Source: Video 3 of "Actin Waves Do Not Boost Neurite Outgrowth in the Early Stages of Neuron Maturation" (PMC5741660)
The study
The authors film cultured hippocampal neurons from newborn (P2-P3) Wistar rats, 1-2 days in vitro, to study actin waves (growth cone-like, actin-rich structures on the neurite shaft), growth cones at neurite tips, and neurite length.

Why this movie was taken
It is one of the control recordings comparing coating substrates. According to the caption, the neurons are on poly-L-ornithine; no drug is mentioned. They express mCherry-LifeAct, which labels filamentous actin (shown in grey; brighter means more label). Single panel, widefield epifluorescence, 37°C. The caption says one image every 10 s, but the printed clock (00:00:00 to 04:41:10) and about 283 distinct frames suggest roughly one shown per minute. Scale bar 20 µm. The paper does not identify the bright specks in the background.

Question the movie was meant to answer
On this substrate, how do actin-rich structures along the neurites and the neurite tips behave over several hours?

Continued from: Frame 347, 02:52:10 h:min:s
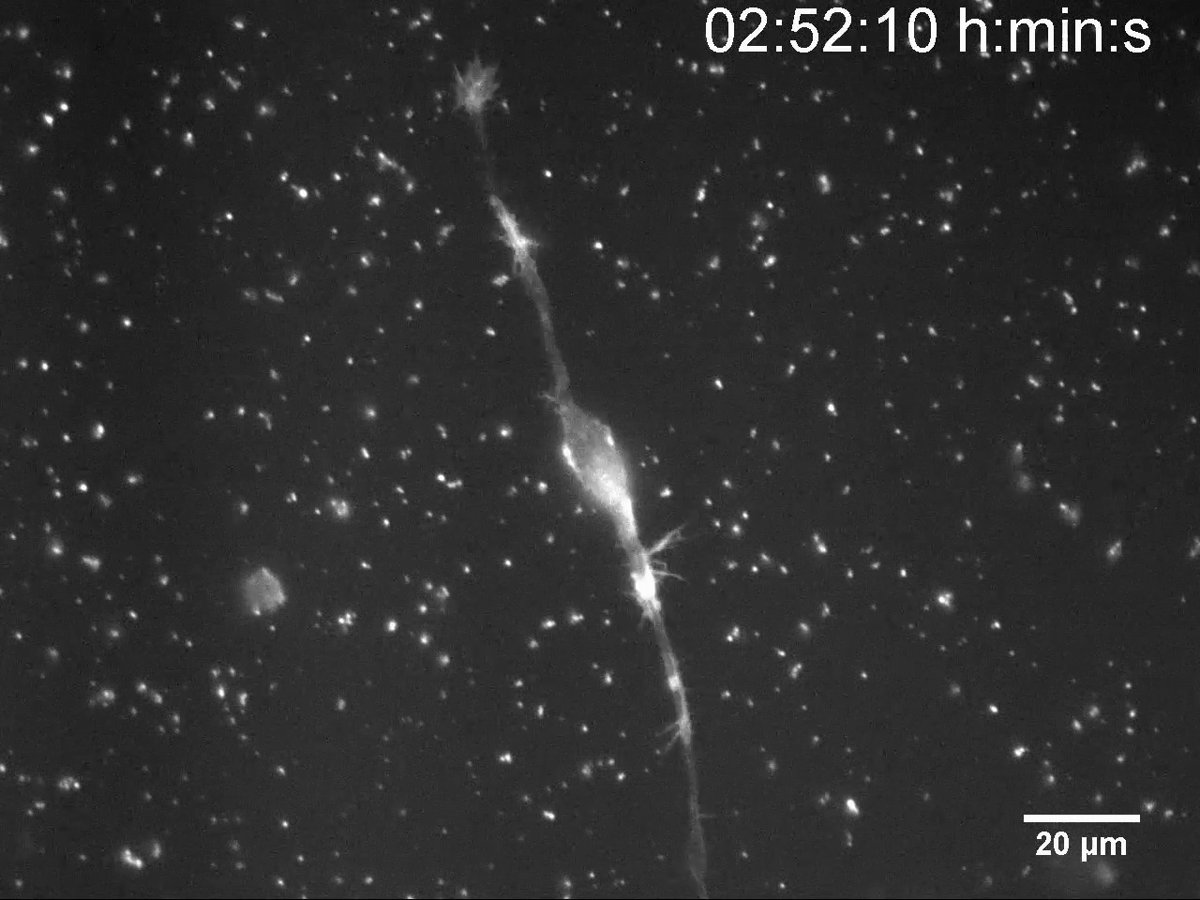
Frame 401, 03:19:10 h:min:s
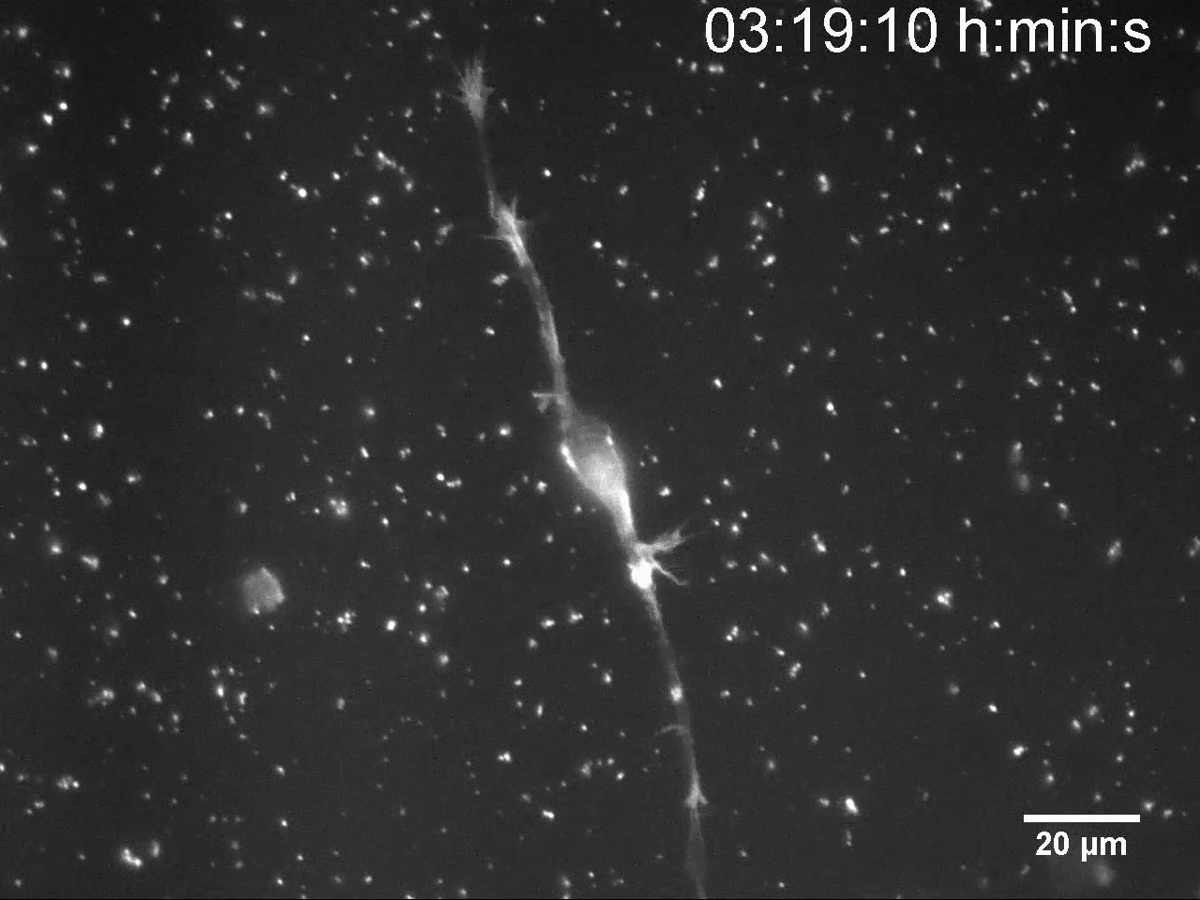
The neuron replaces one failed wave with another, and its visible growth cone gains no lasting length. The wave that was nearing that tip stretches and pales between 176 and 186 minutes, while about 10-15 µm short. The cone then narrows, extends about 4 µm by 192-195 minutes and slips back, ending almost where it began. Disassembly probably overtakes assembly in the wave; the brief extension could reflect a faint remnant that reached the tip, or the tip's own actin cycle.

Near 181 minutes the base of the same neurite throws out looped, ruffle-like actin. This compacts into a bright mass by 186 minutes and travels about 18 µm by 199, roughly 1.4 µm/min. It now sits about where its predecessor was 27 minutes ago. The basal side protrusion stays thin as this wave leaves, fans out at about 195 minutes, then thins again, so it also cycles on its own.

On the longer neurite, actin briefly fills the shaft beyond the dense patch, then fades by 186 minutes. The farther spiky patch creeps outward about 12 µm, leaving a filopodium behind. The dense patch and side branch do not travel outward with this actin, and the patch appears to settle slightly toward the soma.

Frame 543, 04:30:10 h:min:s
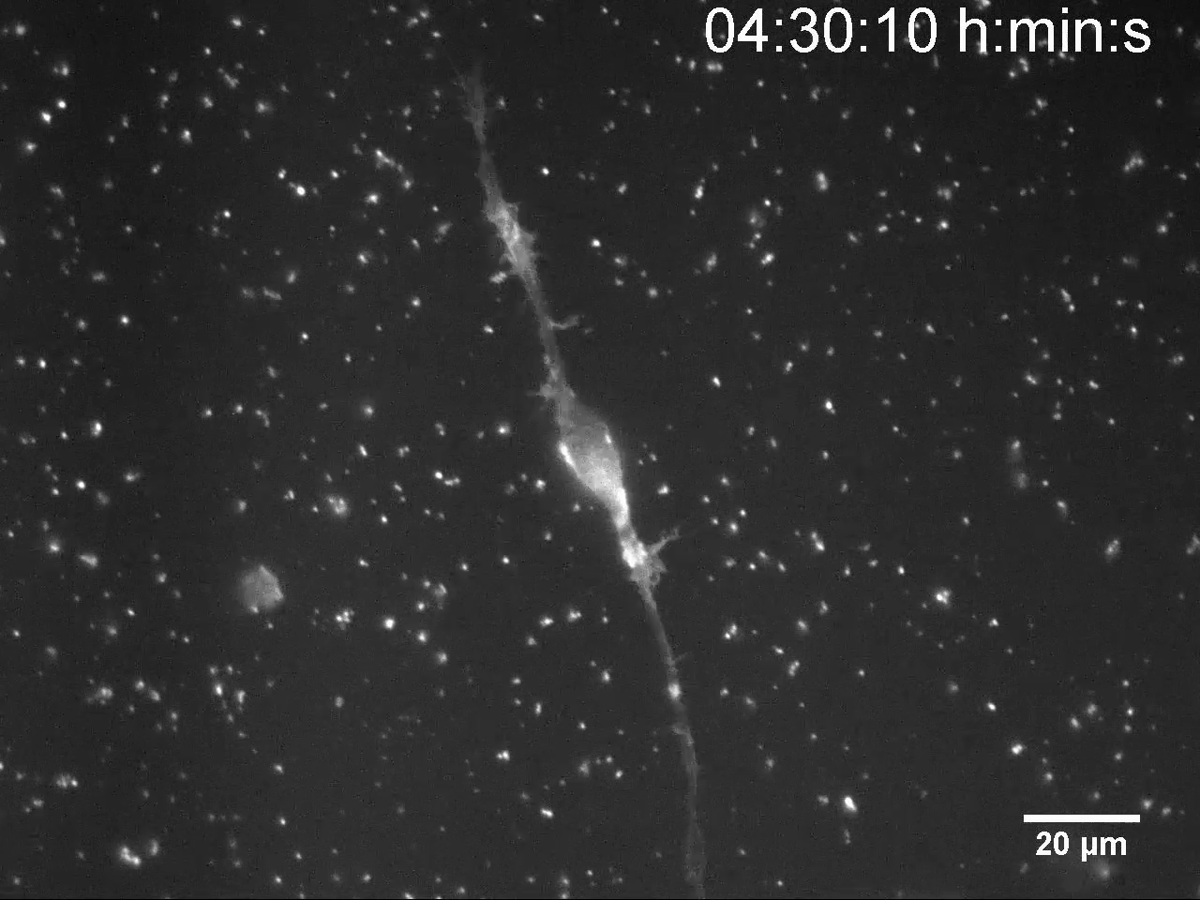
The neuron is still launching actin waves more than four hours in, and one drives the visible growth cone forward only temporarily. The wave that was approaching at 199 minutes enters the rear of the cone by about 206-210 minutes, when the tip has slipped back to its low point. The cone brightens, splays and advances about 6-7 µm by 225-230 minutes, then loses most of this by 243. A looser successor spreads along the shaft and pales by about 240 minutes, short of the cone; the tip still regains about 3 µm by 260. It now sits where it did 71 minutes ago, or 1-3 µm back, as a faint, narrow tip. Bleaching or focus may exaggerate the dimming, since the soma also dims.

A new wave forms at this neurite's base as the side protrusion collapses from spread to thread between 247 and 251 minutes, again fitting a shared actin pool. It stretches along the shaft, with LifeAct concentrated at both margins, then shortens. Its centre moves about 22 µm in 20 minutes (1.1 µm/min), leaving its front 15-20 µm behind the cone.

On the longer neurite, a weak wave leaves the dense patch near 214 minutes and fades within about 10 µm. The distal spiky patch creeps a little farther, stalls and dissolves by about 240 minutes. The dense patch slips roughly 3 µm toward the soma and its side branch shrinks to a spike, so outward actin assembly there is probably weaker.

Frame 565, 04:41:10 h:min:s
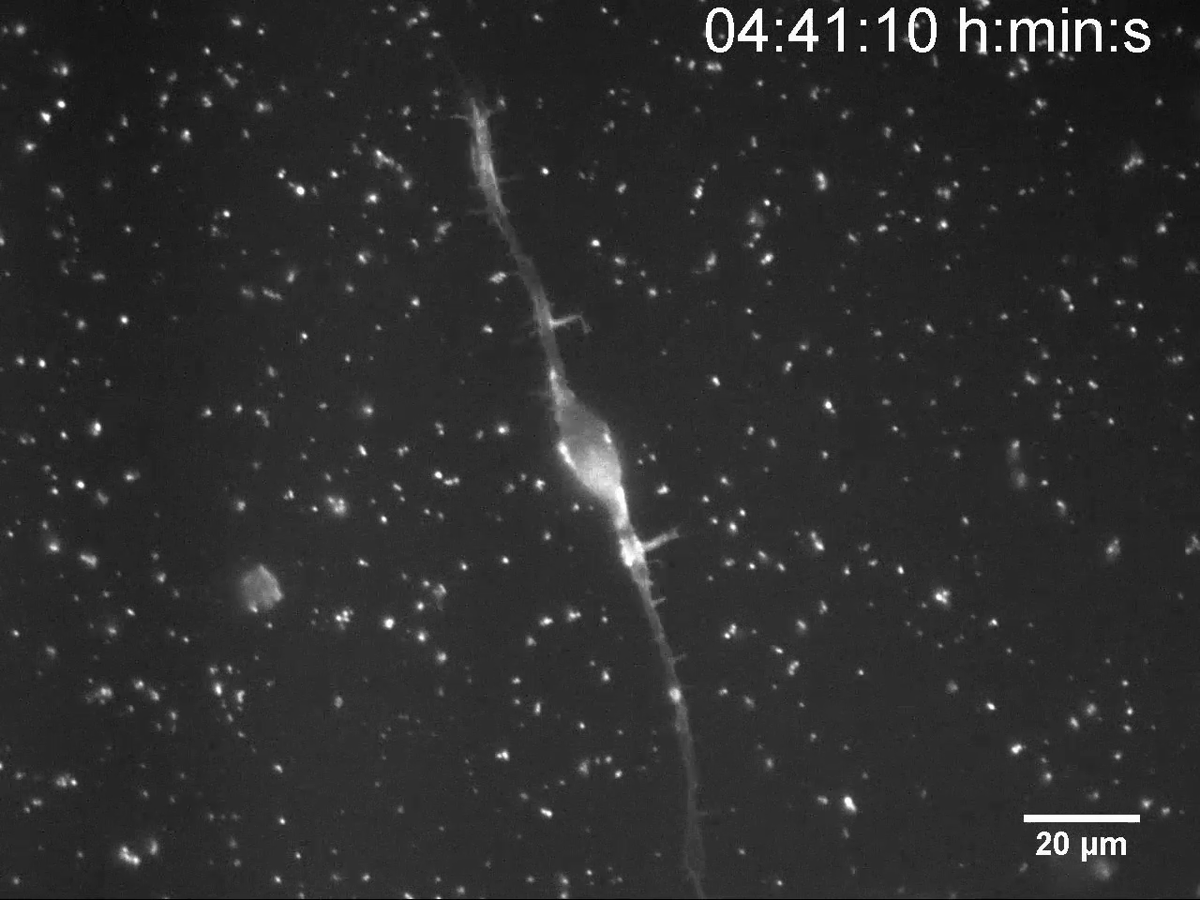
The neuron delivers its latest actin wave into the rear of the visible growth cone just as the recording ends. The wave front travels about 18-19 µm, fastest in the first three or four minutes, when it flares into a filopodia-rich fan, and it ends as a slimmer spiky mass. The shaft behind it pales. The faint veil ahead narrows to a thread, so the tip shows no gain, and whether a push follows cannot be seen.

At this neurite's base, the side protrusion throws out spikes at about 273 minutes. A looped ruffle follows on the shaft by 275, then LifeAct fills the shaft as far as the small side process, which lengthens and bends. This is probably the next wave starting, as at 181 minutes. The longer neurite's dense patch stays in place close to its branch, which is reduced to a spike.

Over these hours on poly-L-ornithine, waves recur on both neurites, but about half of those on the visible-tip neurite fade before reaching the cone. The tip gains about 3-7 µm after each of the four earlier arrivals, yet only the first gain lasts, and similar excursions follow some waves that fade short. This probably means that assembly alone cannot secure lasting length.

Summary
The young neuron concentrates F-actin in mobile patches along its two neurites as well as at the visible growth cone. From the first minutes, LifeAct-rich, filopodia-bearing waves form near the soma and travel outward at about 1-3 µm/min, while the shaft pales behind them. Assembly at the front, disassembly behind and adhesion probably drive this travel, but the label alone cannot show it.

On the visible-tip neurite, about eleven waves start in 281 minutes, roughly one every 25 minutes. They reach the cone at about 46-49, 98-101, 157-159 and 206-210 minutes, and the last enters its rear as the recording ends. The others fade or stall short of it, at about 22, 76, 120, 135, 183 and 240 minutes.

On the longer neurite, six waves leave by about 120 minutes, including one at 26 minutes that confirms the build-up seen at 23 minutes. Later activity there is a slow creep that dissolves by about 240 minutes and one weak, short wave near 214. The dense patch does not travel with the waves; after about 160 minutes it slips some 8 µm toward the soma. Side protrusions near both bases turn over in place. LifeAct dims overall by the end.

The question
The movie answers this partly. Actin-rich structures clearly recur and travel along both neurites for hours: 0-17 minutes shows waves leaving the soma region, and 67, 199 and 281 minutes show later ones on the visible-tip neurite. About half fade before reaching that tip. The tip keeps reshaping; corrected for field drift, it gains about 5-6 µm, nearly all between 48 and 60 minutes, and then swings forward and back by 3-7 µm with no lasting length. Each of the four arrivals before the end comes as the tip is at or near a low point and is followed by an advance, in line with work in which most early neurite growth coincides with wave arrival [PMC4805541]. However, advances of about 3-4 µm also peak near 144, 192 and 260 minutes after waves that faded short, so arrival is not shown to be required; faint remnants or the tip's own actin cycle could explain these. The longer neurite's tip is never seen, and one neuron cannot reveal the substrate's effect.

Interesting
1. The longer neurite releases waves roughly every 20-27 minutes, then fast travel largely stops after about 135 minutes while the other neurite continues. A local actin cycle may lose its fuel or drive. Confidence is moderate for the rhythm and stop, which persist after drift correction along the whole shaft, and low for the cause, because light damage and bleaching could contribute. Test by filming at varied light doses.

2. The visible-tip neurite's basal protrusion often shrinks as a wave leaves, as near 53, 73, 95, 158 and 250 minutes, and later re-spreads. The two may share actin or its regulators. Confidence is low to moderate for the timing, because it also swells and shrinks without a launch, as near 80 and 195 minutes, and low for the mechanism. Photoactivate actin in the protrusion and see whether it enters the wave.

3. Waves leave side filopodia or short processes behind, as at 17 minutes; another side process lengthens as new shaft actin arrives near 275 minutes. Waves may seed or feed branches. Confidence is low, since most processes stay short. Film actin with microtubules and score which processes gain microtubules and persist.

